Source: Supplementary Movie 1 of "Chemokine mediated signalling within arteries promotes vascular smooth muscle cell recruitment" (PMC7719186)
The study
The authors use zebrafish mutants, mouse embryos and cultured human endothelial cells to ask why vascular smooth muscle cells associate with arteries rather than veins in early development. One gene they test is klf2a, a blood flow-regulated transcription factor, using a CRISPR/Cas9 8 bp deletion allele (klf2aΔ8).

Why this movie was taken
It is the control of a pair; Supplementary Movie 2 shows a homozygous klf2aΔ8/Δ8 mutant. Here a living wild-type sibling from the klf2aΔ8 line is filmed. The single greyscale panel appears to be transmitted light, with no fluorescent marker; dark patches are probably pigment. The description names the axial vasculature as the site of interest, but no vessel is labelled in the frames. Images were acquired at 20 frames per second over 15 s; the file has fewer frames than that implies, so its playback timing is unsure. No clock or scale bar is visible, and the age is not stated for this movie.

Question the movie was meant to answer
What is blood flow like in the axial vessels of a control sibling, for comparison with the klf2a mutant?

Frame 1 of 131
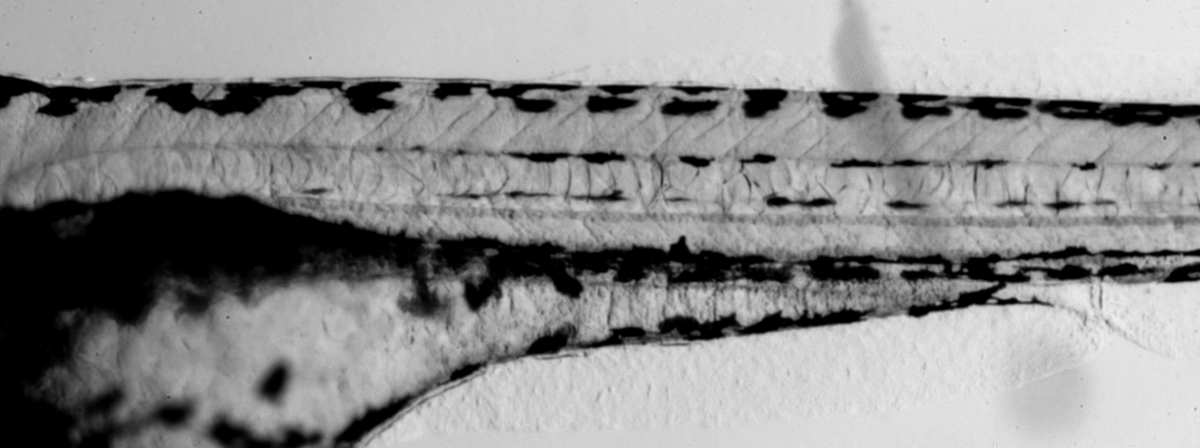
This is the trunk of a living zebrafish larva in side view, with the yolk mass toward the head and the gut and yolk extension tapering to the vent. The notochord, crossed by the thin walls of its large vacuolated cells, runs beneath the upper trunk muscle with its slanted segment boundaries. Beneath it should lie the axial vessels: the dorsal aorta, carrying blood from the heart tailward, and below it the posterior cardinal vein, returning blood headward. Arterial flow is normally faster and more pulsatile, so the aortic endothelium feels stronger shear.

Endothelial klf2a expression in zebrafish depends on blood flow (PMC4624238), and the study asks whether such flow-linked signals help explain why smooth muscle cells settle on arteries rather than veins. This wild-type sibling sets the baseline: if mutants flow similarly, a vessel-wall difference is harder to blame on altered circulation.

The trunk looks intact, with orderly muscle segments, and melanophores already form dorsal, lateral, ventral and yolk stripes, suggesting a larva probably a few days old. The narrow grey band directly beneath the notochord is the likely dorsal aorta. The granular strip along the upper edge of the ventral melanophores, separated from the aorta by a layer of muscle, is the likely posterior cardinal vein. Only movement in later frames can show that blood is flowing.

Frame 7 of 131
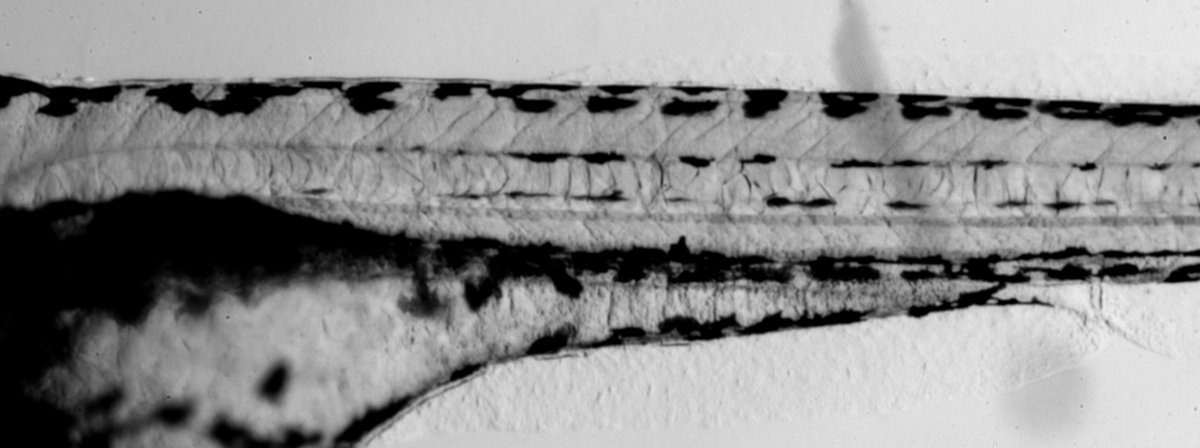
Blood is flowing through the dorsal aorta toward the tail and through the posterior cardinal vein toward the head. The grain in the two vessels shifts in opposite directions while the muscle boundaries, notochord and melanophores stay still, so passing red cells must carry it. The vein is the granular strip along the upper edge of the ventral melanophores.

The two flows also behave differently. Aortic cells advance by only about a fifth of a body segment per picture at frames 3 to 5, then by about a third at frame 6 and half at frame 7. Venous cells keep to roughly a tenth to a fifth of a segment. The aorta is therefore already pulsing, probably with a heartbeat's pressure wave arriving around frames 6 and 7, while the vein is slower and steadier. Its endothelium should feel weaker and less variable shear.

The thin intersegmental vessels that climb between the muscle blocks flicker with passing cells too, so blood reaches the dorsal trunk. The still body means twitching is not creating these changes.

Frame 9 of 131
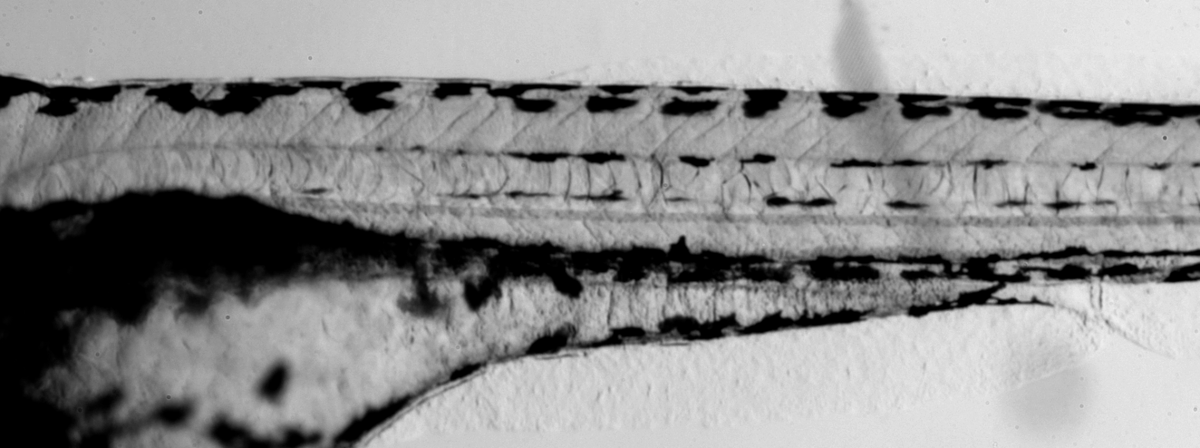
The dorsal aorta is in the fast part of its cycle, with red cells racing tailward behind the pressure wave that began by frame 6 or 7. Cells already covered about half a body segment per picture at frame 7, and at frames 8 and 9 they can no longer be matched from one picture to the next, probably because they travel farther still. Above the gut, the band beneath the notochord becomes smoother over the same frames and is at its most even at frame 9, as expected if cells smear more within each exposure.

The posterior cardinal vein keeps its slower headward flow. Its cells can still be followed, at roughly a tenth of a segment per picture at frame 7 and a fifth at frame 9. That small rise may be a damped echo of the arterial beat, but it is only one. In zebrafish larvae, the capillary bed between artery and vein normally takes up most of the pulse. The muscle, notochord and melanophores stay still, so the trunk is not twitching.

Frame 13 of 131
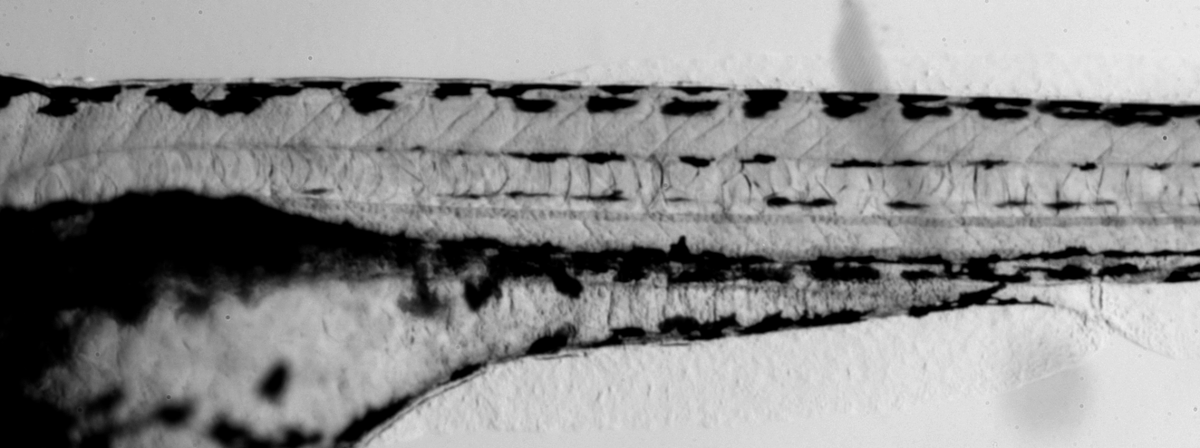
The dorsal aorta is running down between heartbeats, with red cells steadily losing speed as the pressure from the last beat falls away. Their tailward advance per picture shrinks from about a third of a body segment at frame 10 to a quarter, a fifth and finally a tenth at frame 13. The band beneath the notochord meanwhile turns from nearly even to finely beaded, as slower cells smear less within each exposure. Notochord walls and segment boundaries stay equally sharp, so refocusing is not the cause.

Frame 5 was the previous slow point, so one beat has taken about eight frames. If these frames keep the stated 20 per second, that is about 150 per minute, plausible for a zebrafish larva.

The posterior cardinal vein carries its cells headward at about a sixth of a segment per picture, slowing only a little at the end. At the arterial low point, the two flows are about equally fast. Over the movie so far, several intersegmental vessels rooted on the aorta carry cells dorsally, while at least two joined to the vein carry them ventrally. Other work likewise finds a mix of arterial and venous intersegmental vessels (PMC6737902).

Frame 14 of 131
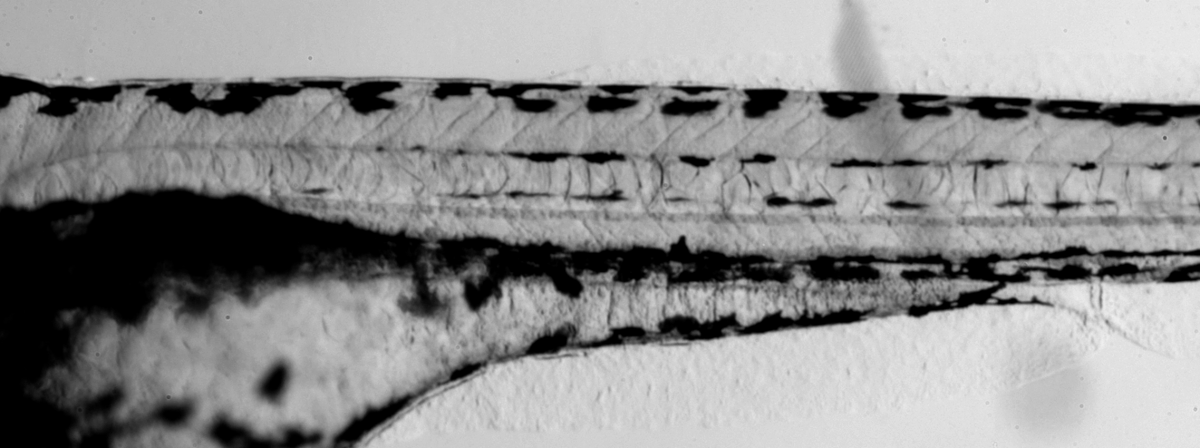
The heart has probably just pushed a new pressure wave into the dorsal aorta. At frame 13 the red cells crept tailward by only about a tenth of a body segment and were easy to match; at frame 14 no clear match remains, as expected if they suddenly travel much farther. The slowing had taken about four frames, whereas the speeding up takes one. That asymmetry fits an arterial pulse, with fast ejection followed by slower run-off as pressure falls.

The aortic band looks only slightly less beaded in places, and overall its grain has not fallen. Each frame overlays two successive camera images, so grain is a weaker gauge of speed than how far the cells move.

The posterior cardinal vein shows no comparable jump. Its cells still advance headward and remain easy to match, at about a sixth of a segment compared with a tenth at frame 13. The venous endothelium therefore feels a much gentler change in shear than the aortic endothelium does across the same moment.

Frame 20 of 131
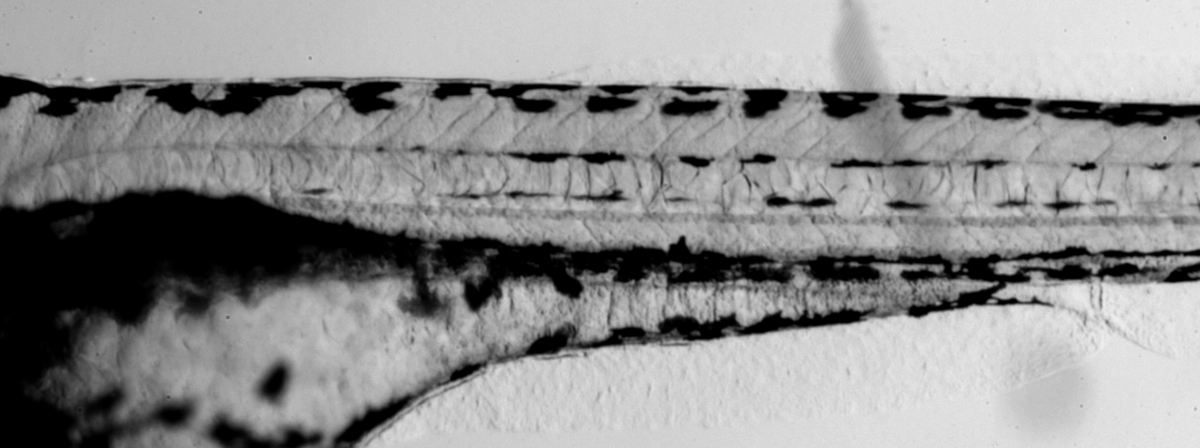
The dorsal aorta probably stays in fast flow here, still driven by the pressure wave that arrived at frame 14. Its red cells cannot be matched at frame 18, and the faint match at frame 20 puts them about half a body segment farther tailward per picture. The band beneath the notochord gives mixed signs: above the gut it becomes smoother by frames 18 to 20, while farther back it becomes patchier. A change in heartbeat should affect both stretches together, so unevenly spaced cells are a better explanation for this patchiness than slowing.

Only three separate moments are shown, because frames 14 to 17 hold one picture and 18 and 19 another. A slow phase could pass between them unseen, and the eight-frame beat measured up to frame 13 cannot be continued by counting frames here.

The posterior cardinal vein keeps its headward flow at about a fifth of a segment per picture at frame 18. The muscle and notochord stay still.

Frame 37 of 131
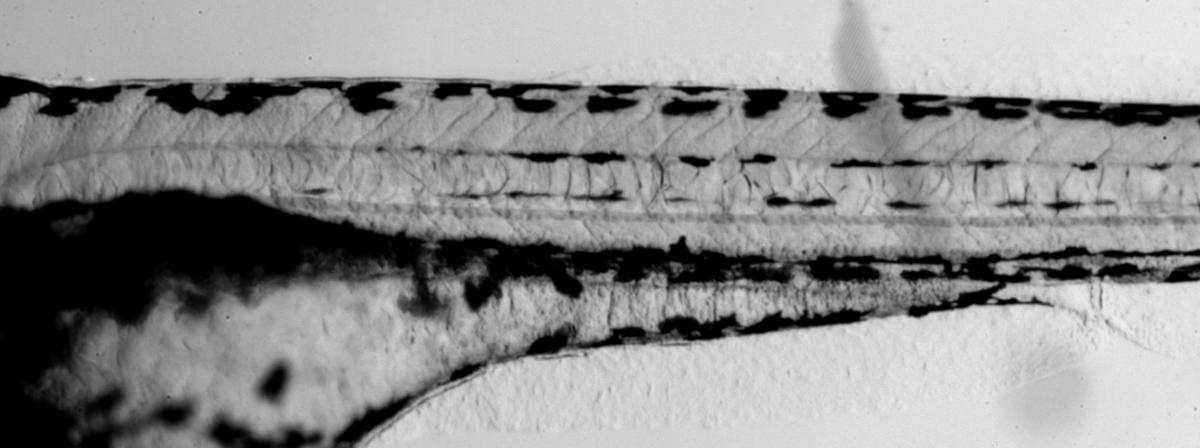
The two axial vessels carry blood differently: the dorsal aorta moves its red cells too fast to follow from picture to picture, while cells in the posterior cardinal vein travel headward slowly enough to be matched. Venous cells advance by about a sixth of a body segment per picture at frames 36 and 37, and by nearly a third at frame 30, where more time may separate the pictures. Both vessels are seen in the same exposures, so the difference supports faster arterial flow and stronger shear on the aortic endothelium.

The aortic band does not change evenly. Toward the vent it becomes smoother by frames 36 and 37, while above the gut it becomes grainier up to frame 36. Texture alone therefore does not say whether the blood is speeding up or slowing here.

Frames 22 to 29 hold a single picture, so the circulation is not seen during that stretch, and any beat inside it is lost. The aortic band keeps its width, with no sign of large movement of the vessel wall.

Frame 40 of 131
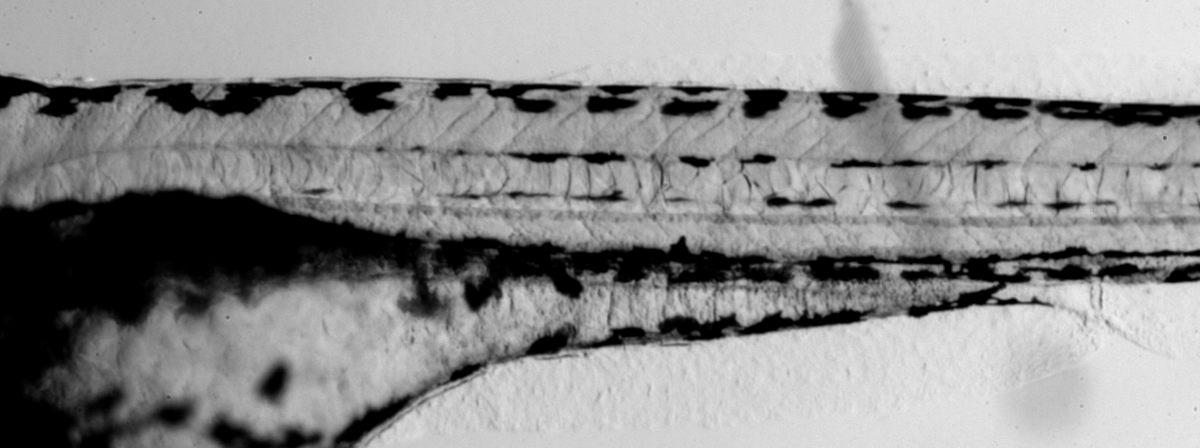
The dorsal aorta keeps carrying red cells tailward through this short interval. Above the gut, cells advance by a little under half a body segment per picture at frame 40, slow enough for a match that was missing just before, so the aorta may be slowing. The match is weak, and behind the gut's end the band simply swaps one mottled pattern for another.

The posterior cardinal vein, along the upper edge of the ventral melanophores, still moves its cells headward at about a sixth of a segment at frame 37. Past the vent, the venous channel dips between the two rows of ventral melanophores, and its blood keeps changing there too.

Rounded, cell-like bodies beside that channel, tucked among the ventral melanophores, keep their shapes and neighbours. They are therefore probably resident tissue rather than circulating blood, so not every granule near this pigment reports venous flow.

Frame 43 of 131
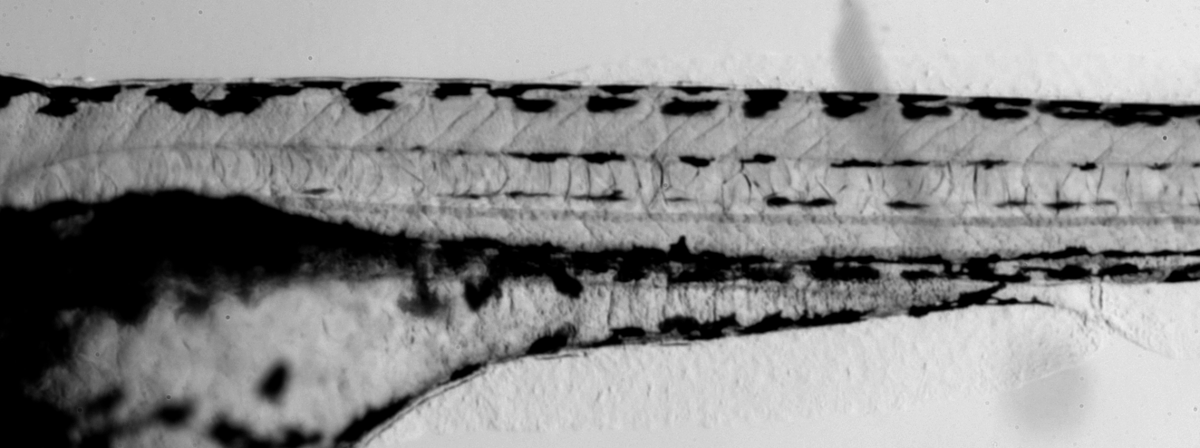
The dorsal aorta probably still carries moving red cells, but this interval offers only one comparison. Frames 40 to 42 hold the same picture, so their unchanging dots do not mean that blood has stalled. At frame 43 a new picture arrives and the band beneath the notochord shows a different pattern of grain, slightly more even than before. Muscle softens a little at the same step, so I would not call the smoothing a pressure wave.

Less of the old pattern survives this step than most others, in the vein as well as the aorta, so more time than usual has probably passed between the two pictures. Neither vessel's cells can be matched across it, and speed is unread here.

Just above the ventral melanophores, the grainy strip of the posterior cardinal vein stays dark with cells, as expected in a vein that is continuously supplied. The notochord and melanophores do not move.

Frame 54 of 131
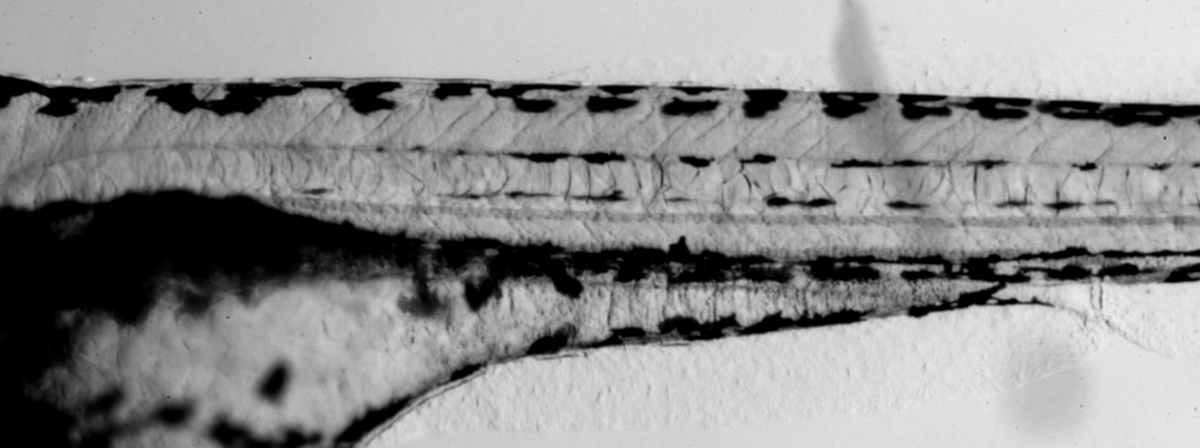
Red cells keep moving tailward in the dorsal aorta and become slow enough to follow only at the end. From frame 43 to 53 they travel too far between pictures to be matched, as in fast flow; at frame 54 a match appears, with cells advancing about two fifths of a body segment. That points to an aorta slowing toward frame 54.

The band beneath the notochord is slightly more beaded at frame 50 than before or after, but the change is small and does not agree with the movement, so I would not count it as a slow phase. The beat is hard to follow here because only five separate pictures fill these frames; 43 to 47 hold one and 51 to 53 another.

The posterior cardinal vein carries its cells headward by only about a tenth of a segment per picture at frames 48 and 54. It moves more slowly than the aorta at the moment when both can be measured, and this matches its lower pressure downstream of the capillaries.

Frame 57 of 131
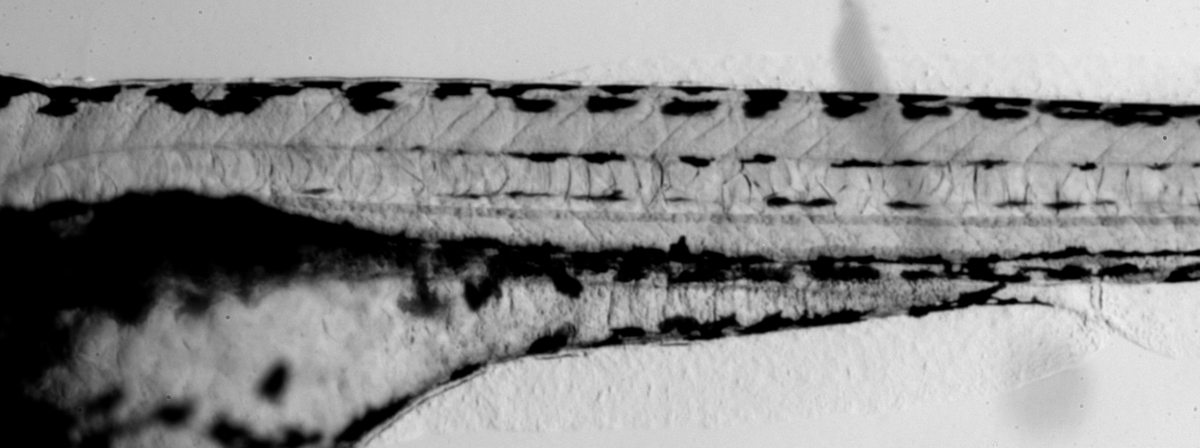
The dorsal aorta has become visibly more beaded, but its red cells have not clearly slowed. The band beneath the notochord is fairly even, with faint lengthwise streaks, at frames 54 and 55, turns mottled at 56 and shows separate dark dots by 57. Notochord walls and melanophore edges beside it stay equally sharp, so the change belongs to the blood. Yet the cells advance tailward by about two fifths of a body segment per picture both at frame 54 and at frame 57, and cannot be matched at 56. Cells passing in a more uneven spacing, or a brief change in speed around 56, would both explain the dots.

The posterior cardinal vein still flows headward, with cells advancing about a tenth of a segment at frame 54 and a fifth at 57. Aortic flow is therefore two to four times faster here. Shear also depends on vessel diameter, so the endothelial difference is likely but cannot be taken straight from these speeds.

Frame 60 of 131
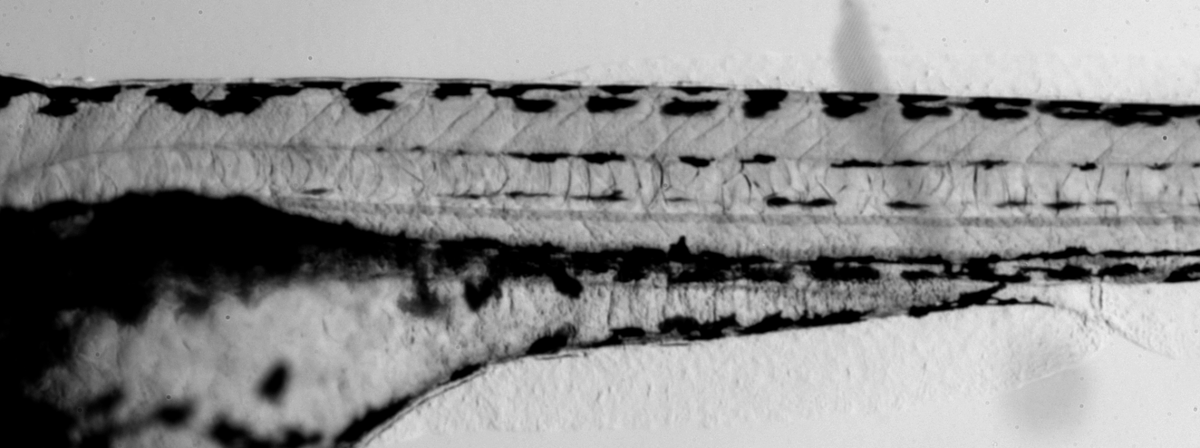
The heart has probably sent another pressure wave into the dorsal aorta. The separate dark dots beneath the notochord at frame 57 give way to a more even band by frame 58, and it is still smooth, with faint lengthwise streaks, at frame 60. The red cells, which advanced tailward by about two fifths of a body segment at 57, can no longer be matched along the whole vessel at 58 or 60. Smoother texture and lost matches together point to faster cells, and the notochord walls and melanophore edges stay sharp, so refocusing is unlikely. As at frame 14, the acceleration takes a single new picture, as expected of arterial flow driven by ventricular ejection.

The posterior cardinal vein stays readable throughout. Its cells move headward by about a seventh of a segment at frame 58 and just over a quarter at frame 60, so the vein may also quicken modestly, though the interval between pictures is not constant.

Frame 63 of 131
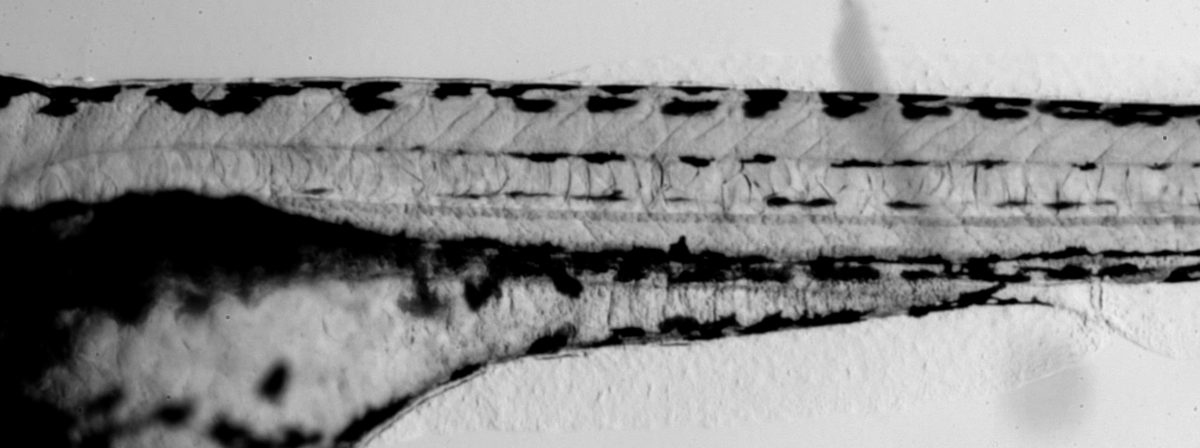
The dorsal aorta is running down from the pressure wave seen by frame 60, with its red cells losing speed as the heart refills. They move too far to match at frame 60, by perhaps two thirds of a body segment tailward at 61, and by only about a fifth at 63. The band beneath the notochord follows: smooth and lengthwise-streaked at 60, slightly textured at 61 and finely beaded by 63, with notochord walls and melanophore edges equally sharp. Here movement and grain agree.

The rear half of the trunk, toward and past the vent, slows at the same time, so the pulse reaches that stretch too. Cells there advance about a quarter less per picture than those above the gut. Branches leaving the aorta along its length may account for this.

The posterior cardinal vein slows far less, from just over a quarter of a segment headward at 60 to a sixth at 63. At the aortic low point, the two vessels again carry cells at similar speeds in opposite directions.

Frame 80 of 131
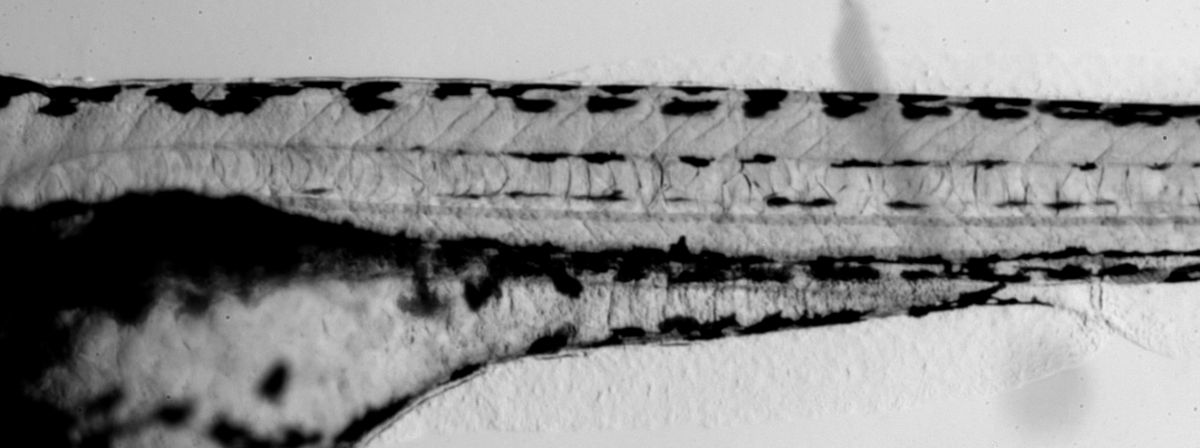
The dorsal aorta completes its slow phase, speeds up and slows at least once more, carrying red cells tailward throughout. Cells advance only a fifth to a quarter of a body segment per picture at frames 63 to 65, are mostly too fast to match from 67 to 76, slow to about a quarter of a segment at 78 and are lost again at 80. The slow points lie about 15 frames apart, which would hold two beats of seven to eight frames, but most pictures here are held for two frames, so a beat between them is inferred rather than seen.

The band's grain hardly follows these changes, so the cells' movement is the better evidence. Past the vent, darker stretches appear in different places, probably where cells are more crowded.

The posterior cardinal vein flows headward throughout, by a sixth to two fifths of a segment per new picture. Those longer steps than at the start probably reflect the longer wait between pictures rather than a faster vein.

